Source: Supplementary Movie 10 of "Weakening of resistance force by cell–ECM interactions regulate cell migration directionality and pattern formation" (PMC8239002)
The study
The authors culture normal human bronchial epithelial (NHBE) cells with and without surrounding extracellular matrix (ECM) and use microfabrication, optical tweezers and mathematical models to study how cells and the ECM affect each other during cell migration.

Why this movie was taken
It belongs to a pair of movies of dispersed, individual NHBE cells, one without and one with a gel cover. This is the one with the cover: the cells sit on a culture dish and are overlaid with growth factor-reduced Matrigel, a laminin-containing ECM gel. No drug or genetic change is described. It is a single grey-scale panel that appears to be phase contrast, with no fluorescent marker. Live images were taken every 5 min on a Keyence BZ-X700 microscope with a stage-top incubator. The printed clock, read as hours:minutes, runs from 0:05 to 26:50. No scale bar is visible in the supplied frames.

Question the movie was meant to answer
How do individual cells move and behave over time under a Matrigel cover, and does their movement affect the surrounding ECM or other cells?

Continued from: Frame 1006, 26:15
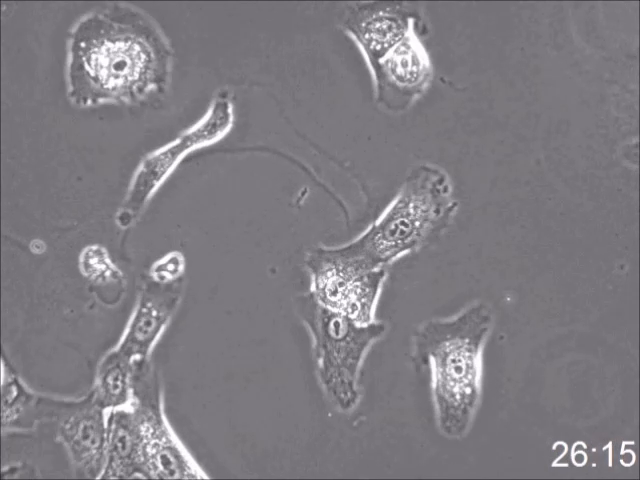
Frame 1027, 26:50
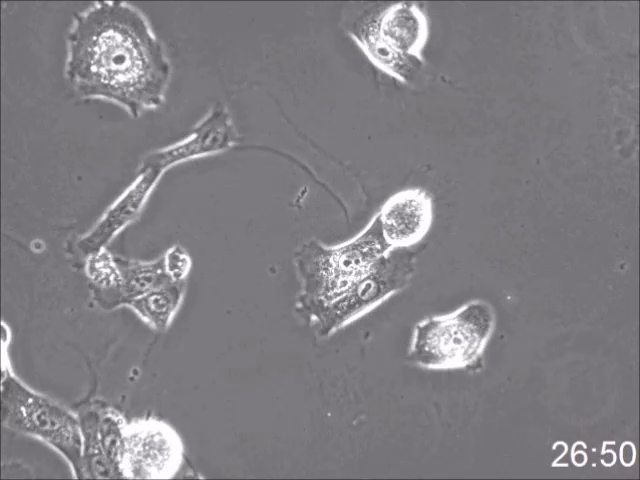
The newborn cells spread along the arch imprint in opposite directions, as their parent had travelled it. From 26:25 the upper one turns its front onto the bare line and bends along it by 26:45, then partly withdraws by 26:50. The lower one travels down the left limb and reaches the shrunken granular body left by the column, while a thin neck keeps the sisters joined. Parted Matrigel probably offers the easier path, though adhesive residue, or fibres left as the parent rounded, are not excluded.

The column breaks by 26:35: its upper two cells recoil into a compact group and leave curved lines below, probably because contraction overcame their junction to the lower cells.

The right-hand cluster's upper cell rounds between 26:40 and 26:50 and its nuclear outline fades, suggesting mitotic entry, yet it stays attached. A lower-left cell and one of the top pair also round, perhaps for the same reason, but the movie ends before any division. The lone lower-right cell keeps its nucleus visible as it shortens, so tail release fits better.

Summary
Bronchial epithelial cells crawl under Matrigel by pushing out lamellae, gripping, contracting and releasing their rears, and curved marks remain where their edges had been. In the first 90 minutes, scattered cells repolarize within minutes and often turn away after contact; one backs into its own trail by 1:00, and a forked mark reappears unchanged after a cell has lain over it. By 4:15, five have gathered and stay joined. From 4:35 to 6:05, two leave that cluster in succession along one line and a third starts to follow. The cells later form a file whose inner edge leaves a long arc (8:20). They extend back along it (10:45), break and rejoin across it (12:25–13:35), and form a branched strand (17:35). After the strand breaks by 19:25, the bare curve keeps its shape, and single cells follow it. One divides there by 25:40, and its daughters extend both ways along it by 26:50. Other cells divide at 4:25, 17:40 and 23:10, and at least one probably dies. Contraction and adhesion probably build and break the strands, while altered gel biases their routes.

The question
The movie answers partly. Covered cells change shape rapidly, reverse, pair and split, and form strands, although some lone cells barely travel. Their movement very probably alters the matrix: dark lines lasting at least half an hour are common in ground the cells have left, and nearly absent in the uncovered companion movie, so the visible marks seem to need the gel. Reuse is also stronger under the cover. In each 5-min step, cells entered about 14% of adjoining ground vacated more than an hour earlier but 3% of ground never visited; without the cover, the figures were about 29% and 17%. The old-to-new ratio stayed higher under the cover at every setting tried, although at the strictest it barely differed. This is one field per condition, with approximate outlines. The successive followers at 6:05 and the bare arc at 26:50 are the best single examples. Lines that stay curved after cells let go favour creased or parted gel over taut fibres, and cells can plastically open lasting channels in a basement-membrane-like hydrogel [PMC6175826]. However, phase contrast cannot identify the lines or measure gel displacement; adhesive residue, slack fibres and cell-cell pulling may contribute.

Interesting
First, encounters shift from frequent separation (before 1:30) to longer-lived groups (4:15 onward), yet these groups keep breaking (5:10, 8:05, 12:25, 18:30) and often rejoin along a line. Cadherin junctions may mature, or tracks may bring cells back together. I am moderately sure of the shift, unsure of the cause. E-cadherin imaging and blocking antibodies would test it.

Second, the upper-left and lower-right lone cells keep their centres within about one cell diameter of their starting places for almost 27 hours while repeatedly changing shape. Each may be confined by its own gel cavity, held by its own adhesive footprint, as in MDCK cells on fibronectin [PMC8257581], or be intrinsically less motile. I am confident of the limited travel only. Cutting an artificial channel beside them, or adding cells to dishes already conditioned by others, would separate these.

Third, daughters born on the arc spread along it (25:40–26:50), so a matrix imprint may orient cells after division. My confidence is low, from one clear case with the sisters still attached, and daughters elsewhere respread into their mother's footprint without any gel track [PMC7614879]. Measuring spreading angles for many divisions on and off laser-cut tracks, including laminin-free gels, would test geometry against adhesive cues.

